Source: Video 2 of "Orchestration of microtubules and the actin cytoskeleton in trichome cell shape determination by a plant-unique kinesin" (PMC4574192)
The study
The authors study KCBP (kinesin-like calmodulin-binding protein), a kinesin found only in plants, in Arabidopsis thaliana. Using live imaging, mutants and purified protein fragments, they ask how it relates to microtubules and actin filaments, and what it does in shaping leaf hairs (trichomes).

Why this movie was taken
It is part of the basic description of KCBP in living, non-dividing cells, before the work on trichomes. It shows Arabidopsis hypocotyl (seedling stem) cells; a companion movie shows leaf-type epidermal pavement cells. KCBP is tagged with GFP and expressed from its own regulatory elements (green); microtubules are labelled with mCherry-TUB6, a tagged tubulin (red). The line comes from a cross between the GFP-KCBP line and the microtubule marker line. Three panels show the same field: KCBP (left), microtubules, MTs (middle), and the merge (right). Imaging was by spinning-disc confocal microscopy, one frame every 3 s, 35 frames. Scale bar 5 µm.

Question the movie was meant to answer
Where is KCBP in the cortex of hypocotyl cells relative to the microtubules, and how does its signal behave over time?

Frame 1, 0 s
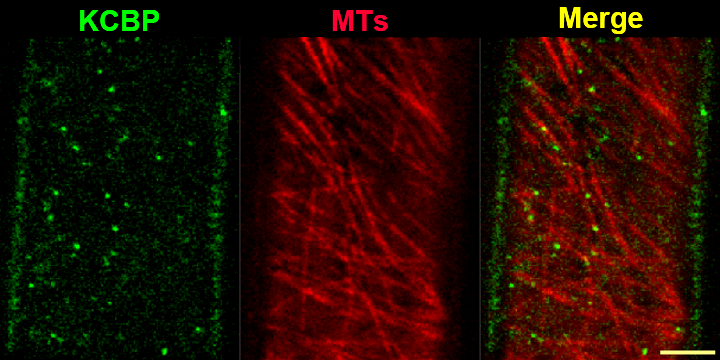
This is the cortex of a non-dividing hypocotyl cell, the thin layer of cytoplasm beneath the plasma membrane. In such cells, cortical microtubules are anchored at the membrane and are known to guide cellulose synthase, so their arrangement influences how the wall yields as the cell elongates. KCBP is a minus-end-directed kinesin-14 that calcium-calmodulin can detach from microtubules. It also carries a MyTH4-FERM tail, the kind of domain that can link a motor to other partners, including membrane or actin. The movie asks whether KCBP coats the microtubules, travels along them or occupies particular sites, and how long it stays.

At the start, the microtubules form a mostly oblique array, with bundles crossing at shallow angles and a more transverse mesh toward one end. KCBP does not decorate their length: it sits in a few dozen small, separate puncta, each probably a cluster of motors. Many puncta lie on or beside a microtubule, but others appear in gaps, where a faint or out-of-focus filament could be missed. KCBP also lines both side edges of the cell, where few microtubules are resolved; this may be a membrane-associated or cytoplasmic pool seen edge-on. One frame cannot show whether the puncta move, or whether their overlap with microtubules exceeds chance in so dense an array.

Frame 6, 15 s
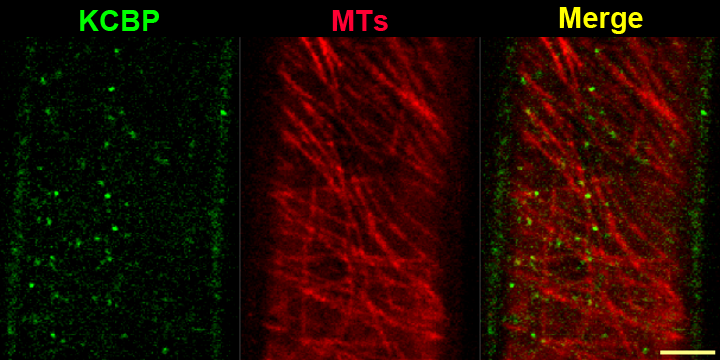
Much of the cortical KCBP is being held in place: at least half a dozen bright puncta, including two beside the oblique bundles in mid-cell, keep their positions for all 15 s. Purified KCBP fragments move at about 0.05 µm/s in bursts between pauses, or about 0.13 µm/s in an earlier assay (PMC3689661), so a freely walking motor would have covered about 0.8 to 2 µm, a displacement easy to see here. These puncta are therefore probably tethered, perhaps through the tail to membrane, actin or a second microtubule site, or held in a non-stepping state.

Other sites turn over. One punctum near the left flank is largely gone by 3 s, two on the upper oblique bundles are lost by 9 s although the bundles remain, and one toward the right flank is compact until 12 s and then loosens into a weak patch at 15 s. Meanwhile weaker ones appear on the left side from about 9 s. Binding and release, or movement in depth, could explain this; bleaching cannot explain the gains. The microtubule array is nearly unchanged, so its rearrangement is not obviously driving the exchange.

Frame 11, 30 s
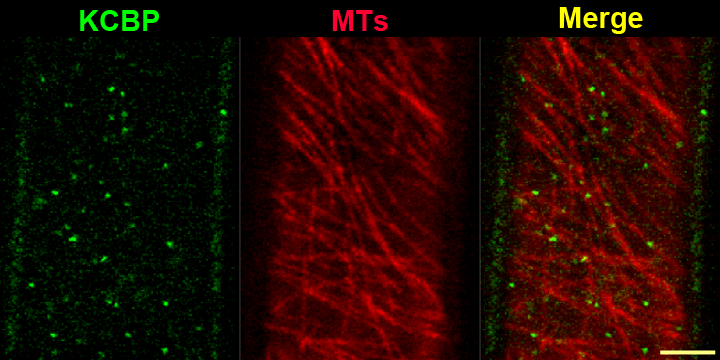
KCBP is gathering at new sites in the upper cell while older anchorages hold. Beside a punctum that has not moved since the start, a loose column of puncta condenses between 18 and 30 s, where only faint microtubules are resolved, so new clusters need not form on prominent bundles. The upper of the two mid-cell puncta has also stayed put for 30 s, which strengthens the case for tethering. Its lower partner dims at 27 s and is gone at 30 s, so that anchorage was only temporary. Another punctum appears toward the right flank, first diffuse at 18 s, then compact from 21 s onward, as if motors gather and then hold there.

KCBP is not wholly immobile. A punctum on a transverse bundle, where other microtubules cross, is bright from 18 s and shifts about 0.4 µm along that bundle by 30 s, roughly 0.03 µm/s. This could be slow or intermittent stepping, but sliding or drag by another partner would look similar, and microtubule polarity is unknown here. To its left, two puncta close together look like one elongated punctum by 27 s, either because they coalesced or because one was lost. Most bundles barely change, so KCBP exchanges on a largely standing array.

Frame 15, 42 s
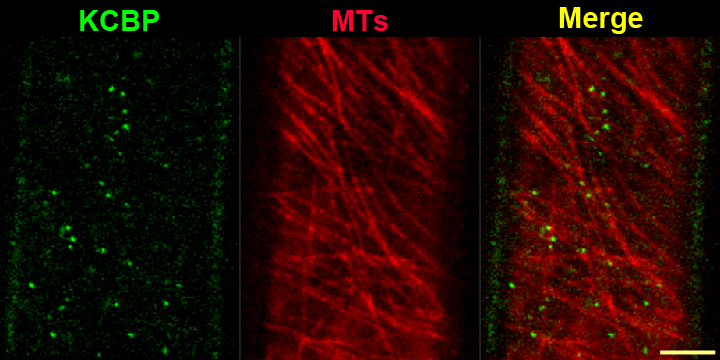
One KCBP cluster is leaving its track while others stay anchored. The punctum that had crept along the transverse bundle stretches away from it at 36 s and lies about 0.6 µm off its earlier site by 39 s, about 0.7 µm by 42 s, still as a single bright spot. Its elongation at 36 s argues for movement of the same cluster rather than replacement. No filament is resolved under its new position, so stepping on a faint microtubule, or drag by actin or an organelle, could move it.

The upper mid-cell punctum and several others stay in place at 42 s. A bright punctum to the right of the oblique bundles dims at 33 s and is gone at 36 s, though the nearby bundle remains, so losing KCBP does not require losing the microtubule. The brightest one on the right edge, stable until 30 s, weakens at 33 s and is gone at 36 s. Meanwhile, on the left, a second and then a third compact punctum form beside a persistent one by 39 s, as if that patch favours clustering. Another appears on the transverse bundle at 39 s and is still there at 42 s.

In the upper cell a microtubule lengthens across a tubulin-poor gap toward an oblique filament, by roughly 1.5 to 2 µm between 18 and 36 s. That is about 0.1 µm/s, near the plus-end growth of 7.4 µm/min measured in Arabidopsis cotyledons (PMC5443160), so real end growth is likely.

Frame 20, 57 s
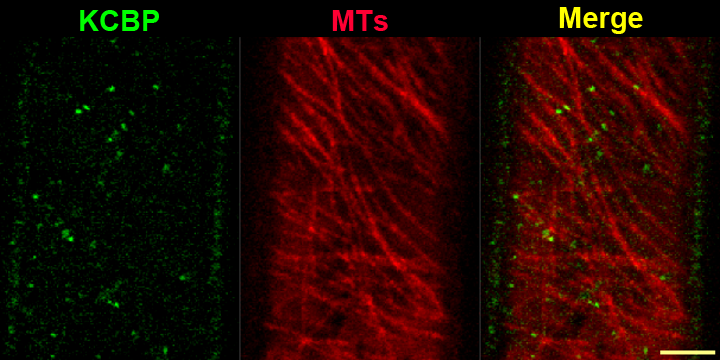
A single KCBP cluster makes a slow, sustained relocation. The punctum that left the transverse bundle continues in roughly the same direction, covering about 1.1 µm between 42 and 57 s, or 0.07 µm/s. This lies within the range reported for purified KCBP (PMC3689661), but the cluster is not on a clearly resolved microtubule, so motor stepping and drag by actin or a moving organelle both remain possible.

Even long-lived sites let go: the two remaining mid-cell puncta beside the oblique bundles fade from about 48 s and are weak or gone by 57 s, although those bundles remain. The earlier split into long-lived and replaceable sites therefore probably reflects a range of dwell times. Release of motors or of their anchor, or movement out of focus, would fit.

KCBP also gathers elsewhere. A punctum between upper oblique bundles, faint at 45 s, is bright at 48 s and gains a close neighbour by 54 s. Another forms at the left flank at 51 s, while the older punctum to its right is still visible, so this looks like new recruitment; the older one is lost by 54 s. The left-hand patch reshuffles its satellite puncta around one that stays fixed, which supports a locally favourable cortical site. In the lower mid-cell, a pair of puncta already present earlier gains a halo of diffuse KCBP by 57 s.

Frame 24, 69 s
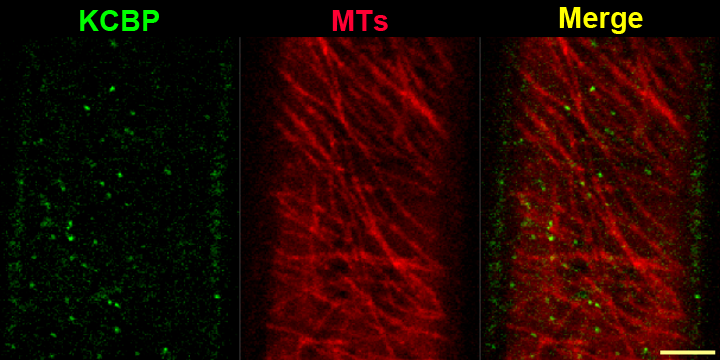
KCBP returns to sites it had vacated. The two faded mid-cell puncta beside the oblique bundles reach their low points between 57 and 60 s, then regain signal at the same places by 66 to 69 s, while the bundles stand. Either something at those sites recruits KCBP again, or that strip of cortex briefly left the focal plane; their shared timing keeps focus a serious alternative. The cluster that had been travelling stops about 1.8 µm from where it was at 36 s and holds still from 60 to 69 s, in a tubulin-poor gap, so it was not simply carried off along a visible bundle.

Gains and losses elsewhere are scattered. The punctum near the right end of the transverse bundle is strong at 60 s, weak at 63 s and gone by 66 s, the one at the left flank fades by 66 s, and the upper pair loses one member by 69 s while its neighbour stays. Such unequal fates a fraction of a micrometre apart suggest release cluster by cluster rather than a cell-wide signal such as a calcium rise.

In the favoured left-hand patch, one punctum holds while a second forms about 1.4 µm away by 66 s, both beside a steep microtubule that begins to brighten. A bright punctum appears abruptly in mid-cell at 69 s, and another settles near the lower end by 66 s. The main bundles stand, but in the lower mesh one oblique filament becomes traceable over a longer stretch, and a round tubulin-poor gap sharpens, probably where an organelle presses under the cortex.

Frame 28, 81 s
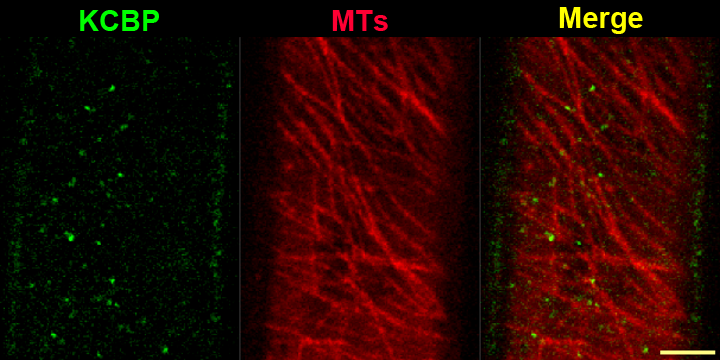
KCBP is being recruited to a new site while neighbouring clusters stay tethered. A punctum moderate at 72 s is compact and much brighter by 75 s and holds to 81 s, below the transverse bundle, at the upper visible end of an oblique microtubule. By 81 s a steep filament connects that point toward the bundle, and the nearby tubulin-poor gap becomes shallower without closing. KCBP arrives before this link is resolved, so it might mark or stabilise a junction, but a filament coming into focus as an organelle shifts would look the same.

In the favoured left-hand patch, the upper of two puncta about 1 µm apart stretches toward the lower one at 78 s and is gone by 81 s, while the lower, fixed punctum brightens by roughly a third. That gain is only about half of what the upper punctum held, so partial merging together with release fits better than complete transport.

The mid-cell sites beside the oblique bundles keep their regained KCBP through 78 s and weaken slightly by 81 s, and the punctum that appeared there at 69 s stays bright. A recurrent punctum at the lower left flank brightens again from 78 s, whereas one at the right edge disappears and another on the right flank weakens. The lower mid-cell pair stays put, so local exchange continues without wholesale release.

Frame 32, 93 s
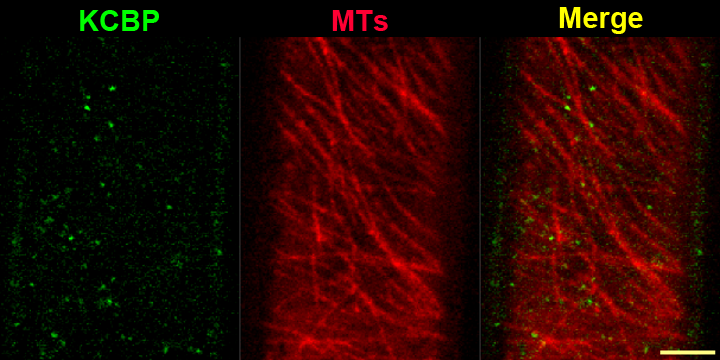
KCBP continues to release and gather cluster by cluster, and its losses again leave nearby microtubules standing. The bright punctum in the left-hand patch holds to 87 s, then shrinks by 93 s without leaving its place, while the steep microtubule beside it goes on strengthening, now about a quarter brighter than at 54 to 60 s. The filament may be gaining partners or coming into better focus; either way, more tubulin there does not bring more KCBP. Below the transverse bundle, the recently recruited cluster weakens from 84 s, yet the steep filament there remains traceable. If KCBP marked that junction, strong accumulation was not needed to maintain it.

In the upper cell, one punctum stays put and another gains a close neighbour by 87 to 90 s. To their right, KCBP shifts about 1 µm toward an oblique microtubule, but at 87 s two puncta coexist, so exchange between adjacent sites fits at least as well as motor travel. In mid-cell, the bright punctum present since 69 s is lost by 93 s, and the two sites beside the oblique bundles fade together a second time from 84 s, again with their bundles in place.

The round tubulin-poor gap deepens again at 84 to 87 s and then starts to fill, so its changes look like a shifting organelle rather than lasting remodelling. A transverse filament several micrometres long, only faint before, strengthens along its whole length by 87 s, which is too fast for plant microtubule growth; it probably came into focus.

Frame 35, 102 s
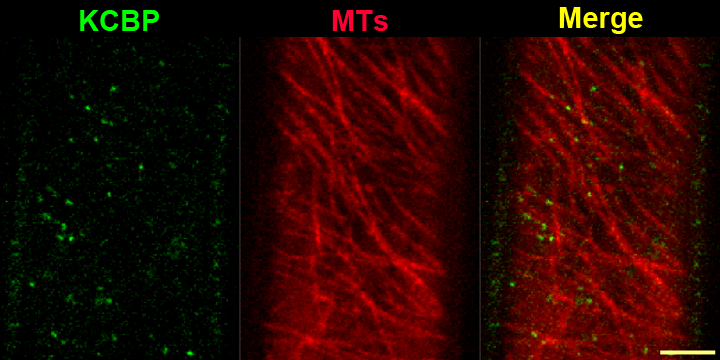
KCBP gathers again in the favoured left-hand patch: the punctum that shrank at 93 s persists, and by 99 s it has a neighbour about 0.9 µm away and another above. All three hold at 102 s, when a further one is clear higher up. The steep microtubule beside them had strengthened earlier and gains nothing more now, so it alone does not explain the timing; a membrane or actin partner may help.

Elsewhere, KCBP brightens again at an existing site in a gap right of the oblique bundles from 96 s, while the punctum below it is lost by 99 s and the right-edge one fades by 102 s. The cluster below the transverse bundle also fades. Along the mid-cell oblique bundles, one punctum dims by 99 s as the upper mid-cell site about 1 µm away, faint since 84 s, becomes bright again. Both sites had held KCBP before and were visible together, so this is exchange between fixed sites rather than a fast run.

The tubulin-poor gap fills and the lower mesh shifts, but the main bundles persist. Over the movie, KCBP forms discrete cortical clusters, only modestly enriched on resolved microtubules, that dwell from seconds to the whole 102 s. Most hold still or exchange locally; one slow relocation of nearly 2 µm between 36 and 60 s is the clearest candidate for transport.

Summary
KCBP occupies discrete spots in the cell cortex, over a largely standing microtubule array, and does not coat the filaments. Each punctum is probably a cluster of motors held by microtubules, membrane, actin or a combination. Dwell times vary widely. Sites in the upper cell, at the left flank and near the lower end hold KCBP from 0 to 102 s within about 0.2 µm, whereas others last only seconds. KCBP fades from mid-cell sites by 57 s although the bundles beside them remain, returns to two of them by 66 to 69 s, fades again from 84 s, and reoccupies one at 99 s. New clusters keep forming: an upper-cell column by 30 s, a close upper pair at 54 to 57 s, one below the transverse bundle at 72 to 75 s, and several in the left-hand patch at 99 to 102 s. Gains and losses are scattered, which argues for local exchange over cell-wide release. One cluster relocates about 1.8 µm between 36 and 60 s, at about 0.07 µm/s, and then stops. The main bundles persist, while finer filaments grow, strengthen or change focus.

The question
The movie answers this partly. It clearly shows KCBP as cortical puncta, some on or beside microtubules and many in gaps, from 0 to 102 s. About 39% of the brightest puncta lie on resolved tubulin, against 29% expected by area, a borderline excess; in the companion pavement-cell movie the same test gives 48% against 26%. KCBP also lines the side edges, most strongly at 0 s. Its signal is dynamic mainly by appearance and disappearance: compare the stable upper-cell and lower-end sites with the mid-cell losses at 57 s and the left-patch gains at 102 s. Sustained travel is rare, and brief runs could be missed at 3 s intervals. Actin is unlabelled, so what anchors KCBP remains open.

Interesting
1. Two mid-cell sites fade and refill in step: bright at 42 s, low at 57 to 60 s, refilled at 66 to 78 s and low again from 84 to 93 s; one is bright again at 99 s. The anchor may outlast the motors. Confidence is moderate that the site is reused and low in the cause, because their shared timing could reflect local focus. Map recurrence in many cells with z-stacks, using TIRF or variable-angle imaging.

2. The left-hand patch repeatedly gathers several puncta around one that stays fixed from 27 to 102 s, although the strengthening of the steep microtubule beside it from 66 to 93 s does not match their timing. It may be a membrane or actin platform. Confidence in the clustering is moderate; its cause is a guess. Co-image actin and membrane-contact markers, and test latrunculin, oryzalin and tail mutants.

3. One cluster moves off the transverse bundle at 36 s and stops in a tubulin-poor gap at 60 s. Its speed lies within the range reported for purified KCBP, 0.05 to 0.13 µm/s (PMC3689661), yet no filament is clearly resolved along most of its path. It may step on a faint microtubule or be dragged by actin or an organelle. Confidence in the movement is fairly high, and in the mechanism low. Image faster with actin labelled, and compare motor-dead KCBP.

